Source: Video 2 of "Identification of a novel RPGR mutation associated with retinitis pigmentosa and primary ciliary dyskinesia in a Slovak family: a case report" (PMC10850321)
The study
The authors examined two young brothers with retinal dystrophy and recurrent respiratory infections for suspected primary ciliary dyskinesia, a disorder of motile cilia. Both carry a one-nucleotide insertion in the X-linked gene RPGR (c.309_310insA). Tests included nasal nitric oxide, electron microscopy, high-speed video of cilia and genetic testing.

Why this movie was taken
It belongs to the high-speed video analysis of cilia. Cells were brushed from the inferior turbinate of the nose after 3 weeks without infection, suspended in RPMI 1640 medium warmed to 35°C, and filmed within 10 min of slide preparation. Inverted phase-contrast microscope, ×400, greyscale, no stain or fluorescent marker, single panel. Recording was at 500 frames per second; the authors judged beating on playback slowed up to 10 times, but the speed of this file is not stated. There is no clock or scale bar. The file has no caption; its number matches the text's Video S2, but which patient is shown is not stated.

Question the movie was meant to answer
How do the cilia on these cells move, and how does the movement of neighbouring bundles compare?

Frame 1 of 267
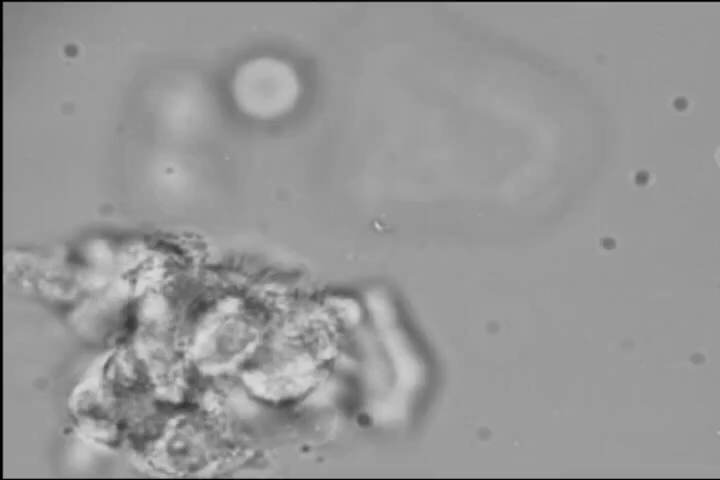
This is a clump of nasal epithelium brushed from the inferior turbinate, and its working parts are the motile cilia on the free apical edges of its multiciliated cells. Each such cell normally carries a few hundred cilia, each built on a basal body and a 9+2 microtubule axoneme. Dynein arms slide the outer doublets to bend the shaft in a fast power stroke and a recovery stroke. In healthy airway, basal bodies share an orientation and fluid couples neighbouring cilia, so their strokes pass as metachronal waves that carry mucus one way. RPGR is known from other work to sit at the transition zone at the ciliary base (PMC10968961, PMC13178666), including the photoreceptor connecting cilium, so one defect could plausibly affect both retina and airway. The movie tests whether these cilia move and whether adjacent bundles agree in timing and direction.

The cells here are crowded and rounded, probably partly from brushing, but the upper border still bears cilia: a tuft of short, separate shafts stands midway along it, and fainter stubs follow toward the clump's blunt end. On the other side of the tuft, toward the tapered end, sits a mottled cap, which could be cilia seen tip-on, matted cilia or stuck mucus. A single still cannot show beating. Small particles in the medium may later reveal flow.

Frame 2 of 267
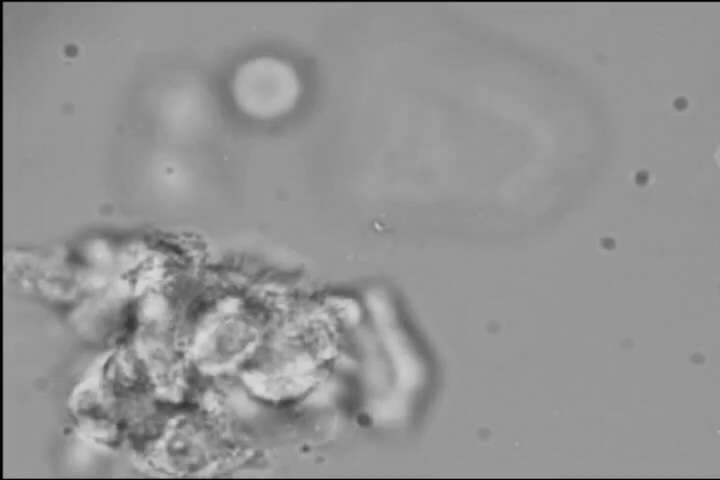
The cilia on the upper edge do not visibly change posture in this single step: the mid-edge shafts still stand, and the mottled cap beside them looks the same, with differences no larger than a slight change in overall brightness. The cell bodies and the suspended particles also hold their places, so neither drift of the clump nor cilia-driven flow shows yet.

This does not mean the cilia are immotile. If each file frame is one recorded frame, the step is only 2 ms. Brushed nasal cilia of healthy children beat at a mean of about 10 to 13 Hz (PMC7545929), so one cycle would span about 40 to 50 frames. Even working dyneins might shift a shaft only slightly here, especially during the slower recovery stroke or a pause between strokes. The difference between tuft and cap cannot be read from one step; that needs a full cycle.

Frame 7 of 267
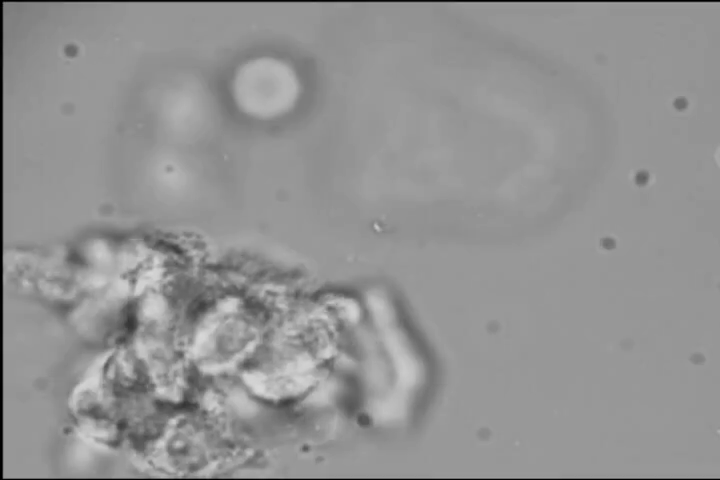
At least one bundle of cilia is now probably moving. In the tuft midway along the clump's upper edge, the separate, comb-like shafts nearest the mottled cap lean and merge into a smoother, lower fringe, while the cell bodies beneath stay put. A change confined to the shafts argues against drift of the clump and suggests that axonemal dyneins in these cilia are still sliding doublets. The cilia have not returned to their starting posture, so this is part of a stroke at most, and it shows neither beat frequency nor which stroke this is.

The mottled cap barely changes. Just beyond it, however, toward the tapered end, a faint out-of-focus band slides outward over the cell's face to its border in these same frames, so there may be moving cilia on that side too. The larger suspended particles hold position, so no net flow is evident, though about 10 ms, if every recorded frame was kept, is too short to judge transport.

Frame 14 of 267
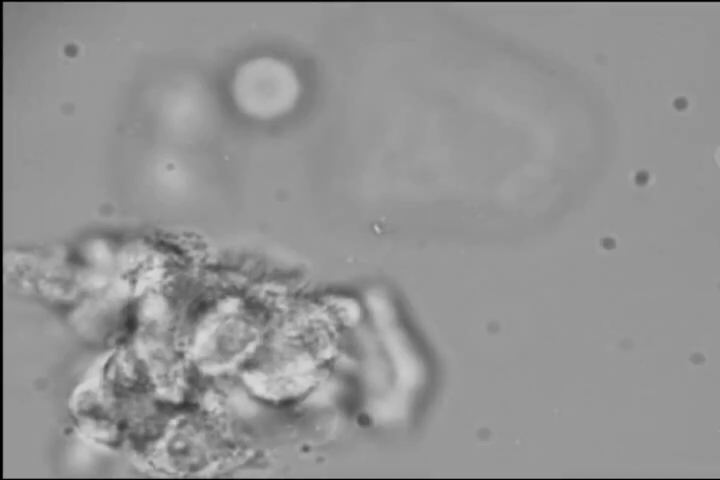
Two neighbouring bundles are now moving, which makes active beating the best reading. In the mid-edge tuft, the half nearer the blunt end rises from a smooth fringe into separate shafts, tilting toward the mottled cap, while the cell bodies stay fixed. Bending one way and then back fits dynein activity alternating between opposing sets of outer doublets; drift or passive settling would not readily reverse like this.

Between this tuft and the blunt end, a second bundle becomes visible: its shafts stand out by frame 10 and lean further toward the blunt end by frames 13-14, while the mid-edge tuft tilts the other way. Neighbours are therefore at different points of their strokes, which could be a metachronal delay or a lack of agreement.

The two halves of the mid-edge tuft stand as combs at different moments, so frames 1 and 14 do not mark one full cycle. The mottled cap does not change, and the larger particles show no directed flow.

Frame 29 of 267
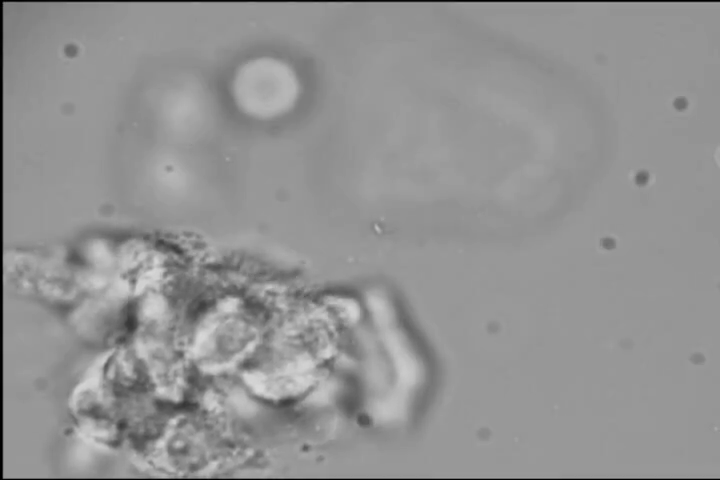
The mid-edge tuft completes an up-and-down swing, so its cilia are beating repeatedly. Its shafts stand most upright near frame 19, tilted toward the mottled cap, then lean back toward the blunt end and by frame 29 lie as a smooth, low fringe, while the cell bodies stay fixed. Such recurrence suggests that the axonemal switch between opposing dynein sets still works. Which lean is the power stroke remains unclear. The swing from low through upright to low has taken roughly 20 frames or more; at 2 ms per frame that would be fast for nasal cilia, and since skipped frames are possible the true frequency stays unknown.

The bundle toward the blunt end lies flattened at about frame 16, has righted to short upright stubs by 19-25 and leans again by 28, so it too beats, with its own timing. The mottled cap keeps its pattern, so cilia there are stiff, barely moving or hidden, or it is not ciliary at all. The larger particles hold position so exactly that they may be stuck to the glass.

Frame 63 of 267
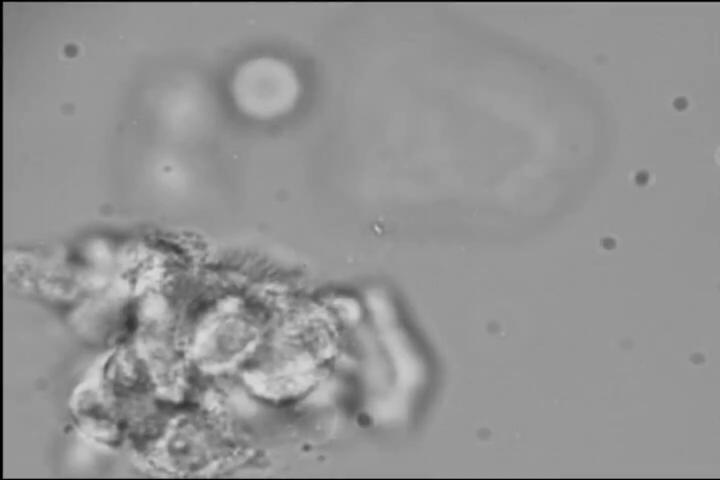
The mid-edge tuft keeps beating in a regular rhythm. Its cilia rise from the low fringe of frame 29 into separate shafts near frame 43, lie low and blended again from about 49, and begin to stand as a comb by frame 63. The upright postures near frames 19 and 43 put the period at about 24 file frames, so dynein switching in these axonemes is probably steady rather than sporadic, and there must still be ATP to drive it.

The bundle toward the blunt end beats faster: it leans toward that end near frames 28, 43 and 62, so it does not keep a fixed lag behind its neighbour. On the other side, just beyond the mottled cap, out-of-focus cilia make one slow sweep, inward over the cell's face at about frames 30-48 and outward again from 52. The mottled cap between them keeps its pattern.

The larger particles stay put, but small free specks beyond the blunt end have crept the same way by about one large-particle diameter. That could be weak cilia-driven flow or convection in the chamber.

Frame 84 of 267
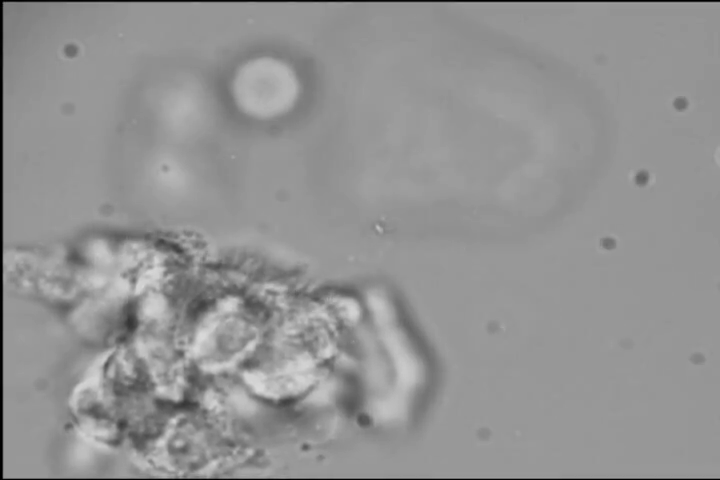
The mid-edge tuft completes another beat on schedule, so its axonemes are keeping a steady rhythm. Its blunt-end half stands upright near frame 68, 25 frames after the last time, leans by frame 70 and stays low from about 73 through 84. The half nearer the mottled cap shows clear shafts around frames 74-80, while the rest is down. The bundle therefore does not move as one; such a lag along its length could be a short metachronal wave or imperfect agreement between its cells.

The bundle toward the blunt end leans again at about frame 83, some 20 frames after its lean at 62. With about 20 frames per beat against about 25 in the mid-edge tuft, the two cannot hold a constant phase, so coupling between them is weak or absent.

Beyond the mottled cap, the slow cilia begin a new inward sweep near frame 80, about 50 frames after the previous one. The cap itself shows no stroke, and the small specks continue their slow common drift.

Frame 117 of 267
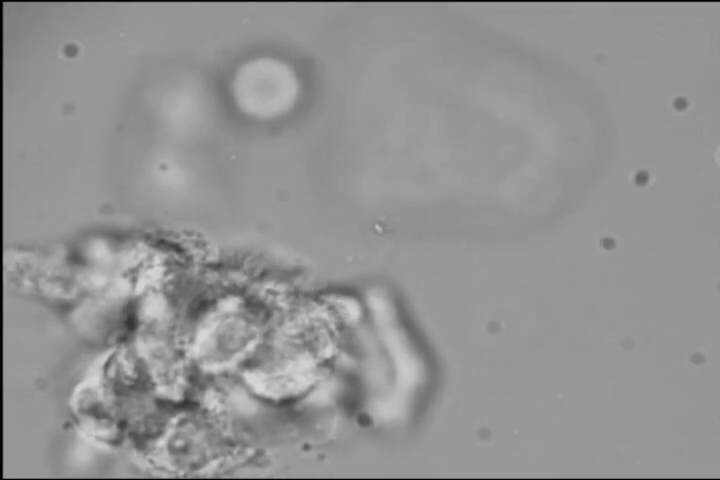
The mid-edge cilia are still beating at an even tempo. Their shafts rise from the low fringe of frame 84 to stand upright near frame 93, 25 frames after the previous upright posture, blend into a low, blurred fringe around frames 98-112, and begin to separate again by 113-117. The low phase takes somewhat longer than the upright one in this beat as in the one before, so the uneven split belongs to the normal cycle rather than to a pause. Dynein switching here shows no sign of failing.

The bundle toward the blunt end leans near frames 83 and 101, so it has already finished a beat in less time than its neighbour needs. The slow cilia beyond the mottled cap complete their inward sweep by about frame 98 and move outward after 105. Three sets of cilia on one border thus keep three tempos, which would defeat a continuous metachronal wave.

The mottled cap shows no stroke. The larger particles hold position while small specks keep creeping in a common direction.

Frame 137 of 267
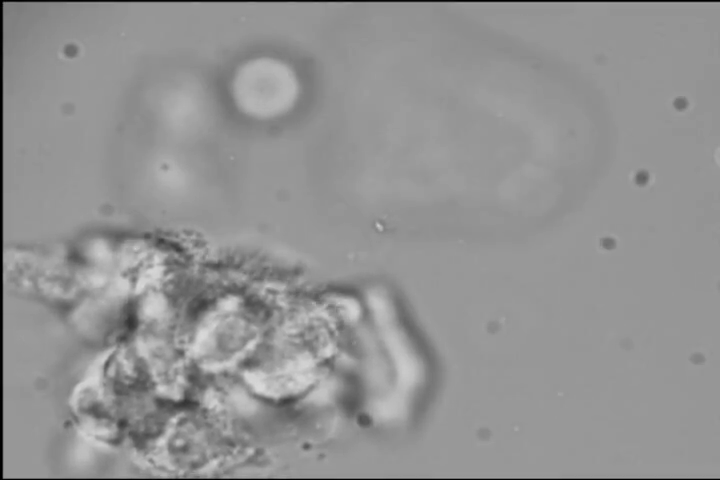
The mid-edge cilia complete another full swing at the same tempo. Their shafts stand upright near frame 118, lean into a low, blended fringe around frames 123-136 and begin to form a comb again at frame 137. The middle of this low phase, near 130, follows the previous one, near 105, by 25 frames. Five successive upright postures have now come 24 or 25 frames apart, so the dynein switch in this bundle works like a steady oscillator.

The bundle toward the blunt end keeps its own quicker pace; a leaned shaft stands out there at frame 134, while the mid-edge tuft is still low. Just beyond the mottled cap, the slow cilia start another inward sweep near frame 130, again about 50 frames after the last, or roughly one beat for every two of the mid-edge tuft. Whether that ratio reflects weak coupling or chance cannot be told.

The mottled cap shows no response to the strokes on either side. Larger particles again hold position, while the free specks drift on slowly.

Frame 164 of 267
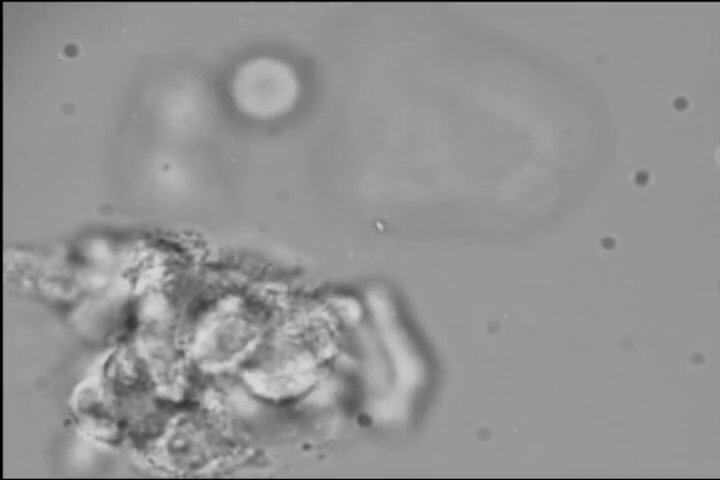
The mid-edge cilia go through another beat on time. Their shafts stand upright near frame 143, 25 frames after the last time, lean and blend from about 149, and lie as a low fringe until about 163; by frame 164 texture is only starting to return. The low phase centres near frame 156, 26 frames after the previous one, so dynein-driven bending continues without slowing.

The bundle toward the blunt end is now clear: a long shaft leans far toward that end at frames 153-155, stands upright near 160-163 and begins to lean again. Its lean at 155 falls in the mid-edge tuft's low phase, but it has righted by 160, while the tuft is still down, so the two share an axis of movement without sharing a period.

The slow cilia beyond the mottled cap sweep inward until about frame 150, then outward from 155. They move mainly across the border, whereas the mid-edge shafts move mainly along it, so their projected strokes differ in direction. The mottled cap stays still.

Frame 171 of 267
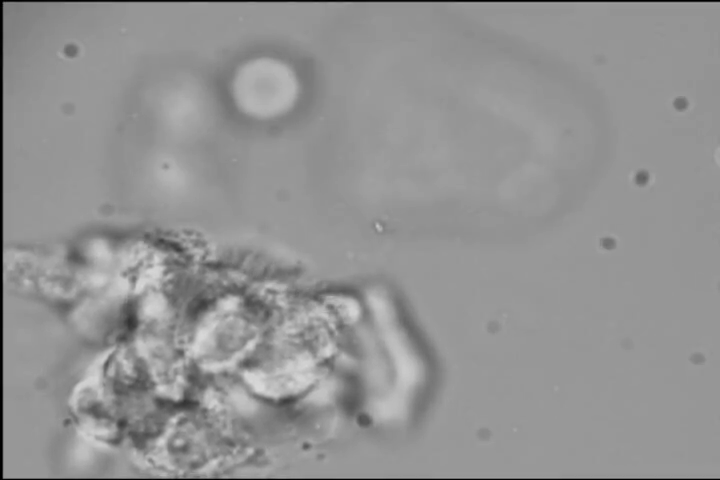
The mid-edge cilia finish the beat by coming back up. Their blended fringe gains faint texture by frames 165-167, its shafts are distinct by frames 169-170, and they form a clear comb at frame 171, while the cell bodies stay fixed. The upright posture near 170 comes 27 frames after the last, only about two frames later than usual, so this is the ordinary small scatter of a steady oscillator rather than a hesitation. The rise is gradual, so dyneins are probably re-bending these axonemes with roughly common timing in this half of the tuft.

The bundle toward the blunt end moves the other way: upright near frame 163, its shafts tilt toward that end by 165-170, while the mid-edge shafts tilt toward the mottled cap. The two neighbours, which were both leaned at about 155, are thus out of step one half-beat later, as their different tempos predict. Opposed movement would partly waste the push on the fluid between them.

The mottled cap shows no stroke, and the larger particles stay fixed.

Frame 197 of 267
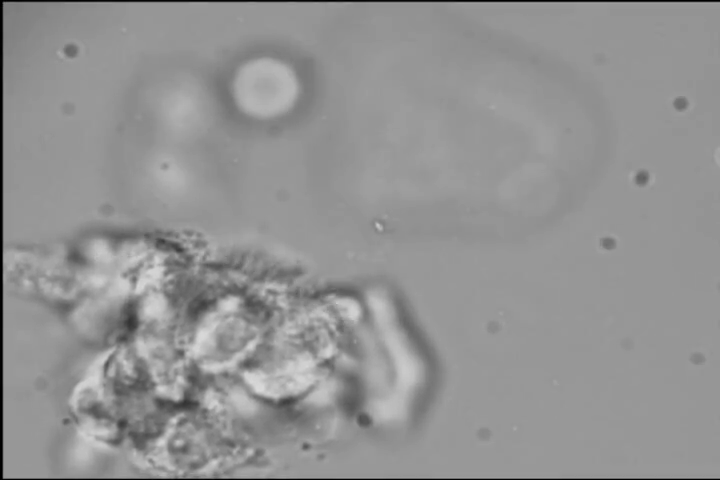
The mid-edge cilia complete another beat at their usual tempo. The shafts, distinct at frame 171, lean by about frame 175, lie as a low, smooth fringe around frames 176-189, regain texture by frame 190 and form a clear comb at frames 193-197. The upright posture near 196 comes 26 frames after the last one and the low phase near 182 also 26 frames after its predecessor, so neither ATP supply nor temperature appears to be falling enough to slow these axonemes.

The bundle toward the blunt end keeps cycling at about 20 frames per beat, with leans near 168 and 187-189, so it again gains on its neighbour. The slow cilia beyond the mottled cap sweep inward at about frames 182-200, some 52 frames after their previous sweep. That bundle is not failing at random: it is regular but about half as fast.

The mottled cap remains unmoved. The larger particles do not shift, but small specks beyond the blunt end continue their slow common drift.

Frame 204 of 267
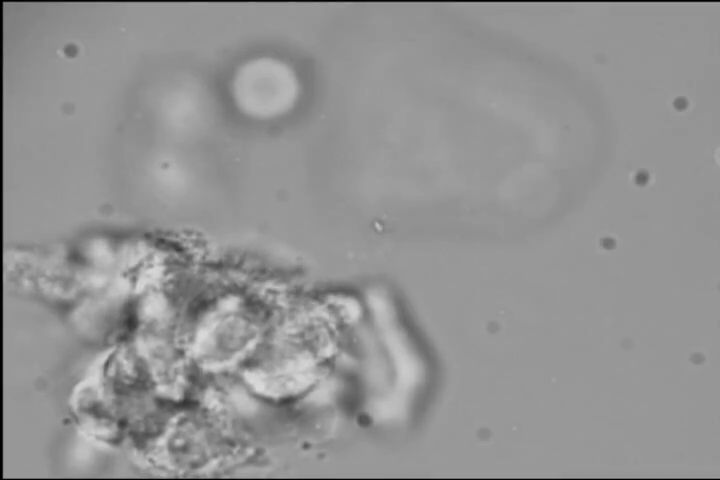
The mid-edge cilia swing down on schedule. Their shafts stand as a comb through about frames 197-199, lean and lose definition around frames 201-202, and lie as a low, blended fringe by frames 203-204, while the cell bodies stay fixed. This lowering begins about 26 frames after the one near frame 176, so the dynein switch is keeping its pace.

The descent from fully upright to mid-swing takes about six frames, against seven for the preceding rise. Slightly faster lowering could mean this is the power stroke, but the difference is too small, and the view too oblique, to decide.

The bundle toward the blunt end stands as short upright stubs at frame 202 and starts to lean by 204, so in this stretch it moves the same way as the mid-edge tuft. The mottled cap stays still as its neighbours sweep down, and the larger particles do not move.

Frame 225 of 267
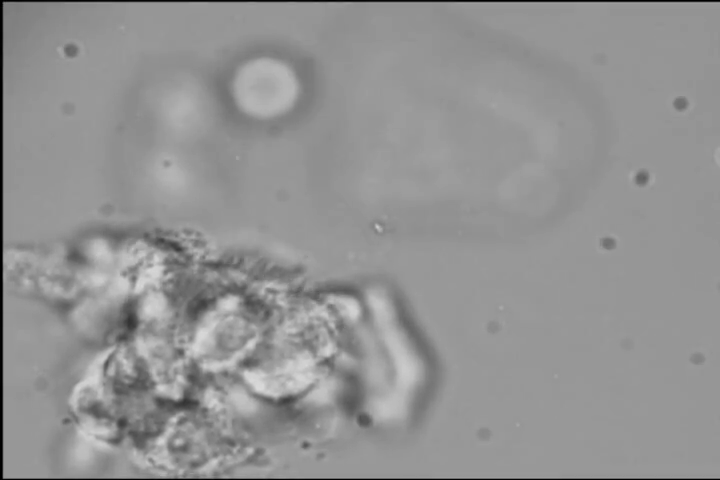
The mid-edge cilia pass through a low phase of normal length and rise again on time. The fringe is smooth at frame 207 and gains faint texture by frames 211-215; its shafts separate by frame 218, stand most upright near 221 and form a slanted comb to 225, while the cell bodies stay fixed. The low phase centres near frame 208 and the upright posture comes 25 frames after the last. The rise from mid-swing takes about eight frames, a little longer than the six or so of the early beats, yet the period has not lengthened.

The bundle toward the blunt end leans with distinct parallel shafts at frame 207, stands upright at 215-217 and leans again by about 225. Since about frame 27 it has made nine beats to the mid-edge tuft's seven, and the two happen to be nearly together now, which is what two independent rhythms do when their phases cross.

The mottled cap shows no stroke, and beyond it the slow cilia move outward at about frames 205-215.

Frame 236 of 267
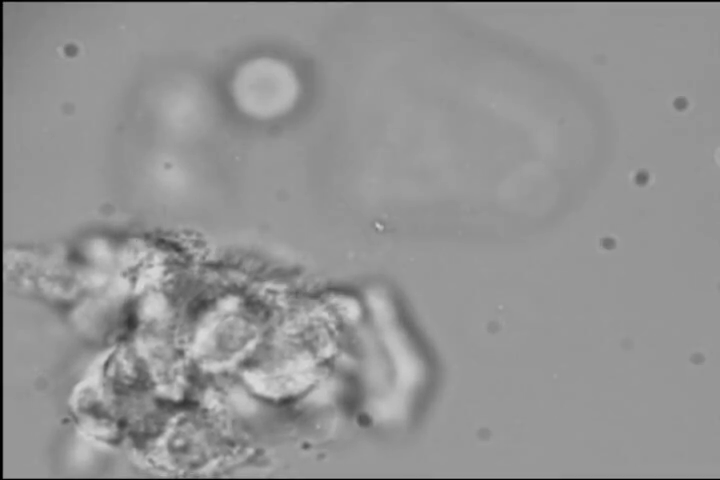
The mid-edge cilia swing down again, so dynein-driven bending continues at an unchanged tempo. The shafts of the blunt-end half stand as a slanted comb until about frame 225, lose definition by 228 and lie in a low, blended fringe near 232-236, while some shafts nearer the mottled cap remain distinct until about 232. From one lowering to the next this beat took about 24 frames, close to all the earlier ones.

The bundle toward the blunt end leans together with it, showing clear parallel shafts at frame 227 and a long leaned shaft at 234, so the two neighbours are nearly in step here. Because they moved oppositely at about frame 170, this agreement looks like a passing overlap of two tempos, although a brief spell of fluid coupling is possible.

Beyond the mottled cap, the slow cilia begin another inward sweep near frame 235, about 52 frames after the last. The cap itself stays unmoved, and the larger particles do not shift.

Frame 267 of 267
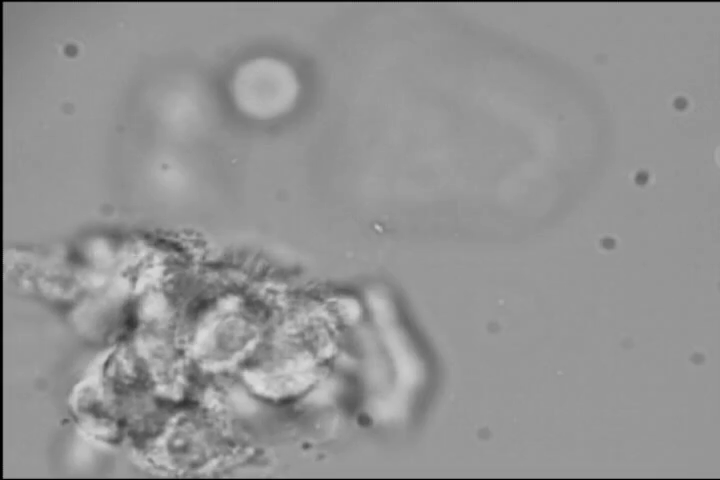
The mid-edge cilia finish the movie still beating steadily. Their fringe, low at frame 236, shows separate shafts by 241 and a clear comb near 246, lies low and blended around 251-260, regains texture by 262 and stands as a comb at 267. The upright posture near 246 comes 25 frames after the previous one; across the movie, ten successive upright postures are 25.2 frames apart with a scatter of less than one frame. Neither fading ATP nor cooling visibly slows this bundle.

The bundle toward the blunt end is upright near 240, leans near 250 and stands again at 262, close to the mid-edge timing in this last stretch, unlike earlier. Beyond the mottled cap, the slow cilia sweep inward until about 250. The cap itself never shows a stroke. Small free specks beyond the blunt end have drifted up to about three large-particle diameters in a common direction, while the larger particles seem stuck.

Disturbed ciliary orientation and disorganised beating have been reported in other RPGR patients (PMC10968961), which could plausibly contribute to the mismatch, but brushing injury and viewing angle remain possible in this single clump.

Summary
Nasal multiciliated cells bend their cilia when axonemal dyneins slide outer doublets, alternating between opposing sets; clearance needs neighbouring cilia to agree in timing and direction. Here three sets of cilia on one border beat, each at its own tempo. The mid-edge tuft is a steady oscillator: the half nearer the clump's blunt end stands upright near frames 19, 43, 68, 93, 118, 143, 170, 196, 221 and 246, 25.2 frames apart with a scatter of less than one frame, and lies low between. The half nearer the mottled cap has a similar mean tempo but is out of step and less regular. The bundle toward the blunt end beats in about 20 frames for most of the movie. Out-of-focus cilia just beyond the mottled cap, toward the tapered end, sweep once in about 52 frames. The mottled cap itself shows no stroke and may be stiff cilia or stuck material. Cell bodies stay nearly fixed. Large particles seem stuck, while small free specks drift slowly in a common direction. Frame numbers cannot safely be converted to Hertz because the playback speed is unknown.

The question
The movie answers this largely. The cilia move, and neighbouring bundles do not beat together. Between about frames 27 and 208 the blunt-end bundle makes nine beats to the mid-edge tuft's seven, so they oppose each other near frame 170 and coincide near 207-250. The slow bundle makes about one beat for every two of the mid-edge tuft. The tempo ratios hold whatever the playback speed. Direction also differs: mid-edge and blunt-end shafts move mainly along the border, the slow bundle mainly across it, roughly 40-50 degrees apart in projection. True frequency, power-stroke direction and full amplitude remain unresolved. One oblique clump also cannot separate an RPGR effect from brushing injury or from the tilt of each cell.

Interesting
1. Bundles within one clump keep different but individually regular tempos. This fits working dynein switches with poor coupling between cells. In other RPGR patients, beating varies among cells of the same patient and basal-body polarity is disturbed (PMC13178666), but areas of dyskinetic cilia also occur in healthy children (PMC7545929). A male has one X, so X-inactivation mosaicism should not explain it. Confidence in the tempo difference is high, in its cause low. Air–liquid interface culture would test whether it persists without brushing injury.

2. The slow bundle's period is close to twice that of the mid-edge tuft, and the two keep nearly the same relation through the film. Weak fluid coupling across the still cap could do this, as could chance. Confidence is low with five sweeps; longer recordings, or stopping one bundle, would test it.

3. Small specks beyond the blunt end drift up to three large-particle diameters, always the same way. The bundles may pump weakly despite their mismatch, or the whole chamber may convect. Confidence in the drift is good, in its cause low. Tracking added microbeads near and far from the tips, with and without beating, would separate these.

